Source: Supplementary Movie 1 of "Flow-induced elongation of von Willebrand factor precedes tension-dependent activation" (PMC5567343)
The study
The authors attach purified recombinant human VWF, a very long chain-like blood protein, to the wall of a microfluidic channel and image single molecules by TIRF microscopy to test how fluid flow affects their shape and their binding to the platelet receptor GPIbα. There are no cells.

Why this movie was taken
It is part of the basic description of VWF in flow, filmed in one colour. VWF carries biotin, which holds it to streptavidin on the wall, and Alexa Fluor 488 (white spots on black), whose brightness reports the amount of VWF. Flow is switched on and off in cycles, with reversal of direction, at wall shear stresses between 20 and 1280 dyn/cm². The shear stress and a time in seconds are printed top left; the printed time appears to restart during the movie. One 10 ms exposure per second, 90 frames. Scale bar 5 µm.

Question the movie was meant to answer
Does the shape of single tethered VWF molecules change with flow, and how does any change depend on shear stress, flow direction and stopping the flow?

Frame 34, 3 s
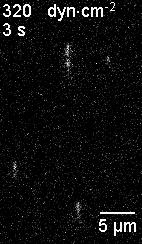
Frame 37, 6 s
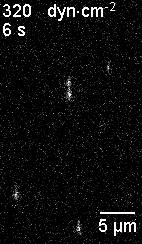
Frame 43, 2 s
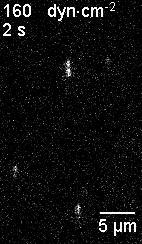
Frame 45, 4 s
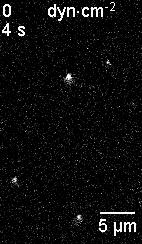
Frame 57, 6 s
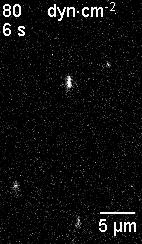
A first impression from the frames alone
At low stress the longest VWF chain opens by a smaller fraction of its own maximum than the shorter chains. Seen: at 160 dyn/cm² (frames 43-44) the three chains reach almost the same distance, about 2.5 µm for the longest and about 2 µm for the left and lowest, although their reaches at 1280 differ about twofold (about 6, 4 and 2.9 µm). As fractions these are roughly 40%, 50% and 70%. At 80 (frame 57) they are roughly 30%, 35% and 45-50%. Subtracting about 0.5 µm of optical blur from every reach keeps the order. Established: a longer flexible chain collects more drag and relaxes more slowly, so at the same shear it should normally stretch by at least as large a fraction. Inference: the longest coil may be more cohesive, with more internal contacts per anchor. It may instead be anchored differently, or its reach at 1280 may include extra contour released only at high tension, which would make its low-stress fraction look small. If general, very large VWF would not simply be the most shear-sensitive per unit length. Only three molecules are available, and the dim ends of the shorter chains limit precision.

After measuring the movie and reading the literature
One long VWF chain opens late; no size rule
In this movie the longest of three bright von Willebrand factor chains opens by a smaller share of its full length at weak flow than its two neighbours, but the paper's own plot of 112 molecules shows no dependence on length, so this looks like variation between single molecules.

The test that a size rule needs, many molecules normalised to their own maximum, cannot be run on these movies. The paper ran it with 112 molecules and it came out against the rule: in Fig. 1d,e the four length bins nearly coincide, with the longest bin if anything highest. The text says that fractional extension does not appear to depend on length and that standard polymer models do not easily explain this.

What the first reader saw is nevertheless there. Von Willebrand factor chains tied to a wall are pulled open by flow. Because flow reverses in each cycle, I measured the distance between the two extreme tips and subtracted the resting spot width. At 160 dyn/cm² the long, left and low chains opened to 0.35, 0.52 and 0.60-0.63 of their reach at 1280; at 80 to 0.21-0.25, 0.43 and 0.42-0.45; at 320 to 0.62, 0.74 and 0.77. A centroid measure agrees at 160 (0.35, 0.50, 0.61). Simulated chains that follow one common curve did not give such gaps, though the simulation leaves out chain fluctuation.

Several measurements limit this. At 320 in upward flow the left chain (0.57) is below the long one (0.70). The order of the two shorter chains changes with flow direction. Their maximum is about 10% uncertain, as they reached farther at 960 than at 1280. The dimmest, shortest molecule gives 0.50 at 160 but 0.24 at 80, the same as the longest. So the count is 3 bright molecules, in which the longest is lowest in both directions at 160 and 80 only.

It does not repeat. The one long chain in Movie 3 (6.1 µm) opens to 0.61, 0.49 and 0.35 at 320, 160 and 80, the paper's average, although in different salt and with GPIbα present. Movie 2 has a single stress.

The best explanation, an inference I put at 85-90%, is that three molecules were drawn from a broad distribution that does not depend on length; individual traces in Fig. 1d and Supplementary Fig. 1 cover their values. Why single chains differ is untested. The tether position is unknown and some chains keep bright compact regions.

The reader's premise is sound: longer chains relax more slowly (Fig. 2c,e), and simulated large grafted chains open at lower shear (PMC6403890). The paper already remarks on the missing dependence. Nothing new remains beyond the individual scatter that it plots. PMC6554656 could not be opened.

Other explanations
1. General rule that longer chains are more cohesive and open late: for, 3 of 3 bright molecules have the longest lowest; against, the dim molecule at 80 equals the longest, the Movie 3 chain is average, and the N=112 bins show no such trend. About 3%.
2. Measurement noise or blur alone: for, faint ends, 960 reach above 1280 reach, order of left and low changing with direction, long not lowest at 320 upward; against, long stays lowest at 160 and 80 under two thresholds, centroid measure and simulation. About 5% as the whole cause.
3. Individual anchoring or compact regions, as the cause of the scatter: for, authors cannot locate the tether, Supplementary Fig. 2 shows bright compact regions in some extended chains and not others, and the long chain here has bright parts at 1280; against, nothing here isolates it. Plausible, untested.
4. Extra contour released only at high tension in long chains: for, the long chain still lengthens from 640 (0.76) to 1280 while left and low look flat; against, long and short bin averages do not diverge. About 5%.

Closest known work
Nearest: PMC5567343 (source, opened): same assay and normalisation; no dependence on length in 112 molecules, which contradicts the general claim. Left as new: only that three particular molecules differ, which its scatter already shows.
PMC6403890 (opened, passages): simulation of grafted collapsed chains; larger grafted chains open at lower shear (critical rate as N to the -1/3), larger free ones at higher shear. The grafted case is opposite to the reader's inference.
PMC11341749 (opened, passages): continuum model; notes tethered VWF unfolds at lower shear than free VWF; no size test of tethered chains in the passages read.
PMC6554656 (tethered VWF extension): tried, not available, unchecked.
PMC4962318, PMC7289367 (abstracts only): theory of critical shear against VWF size; different quantity.

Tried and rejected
Segment-model fit gave no output and was dropped. Thresholded span in a cropped window truncated the long chain and was replaced. Bleaching: zero-flow signal falls between the 1280 and 160 cycles by about 17% (long), 51% (left) and 31% (low); lost signal would shorten faint chains at low stress, against the observed order, so it does not create it. Saturated pixels occur mainly in compact spots; their effect on tip positions was not measured separately. Movie 2 has no intermediate stress. A test that would be needed for any size claim, many molecules in one field, cannot be run on these movies; the paper ran it and it came out against the claim.

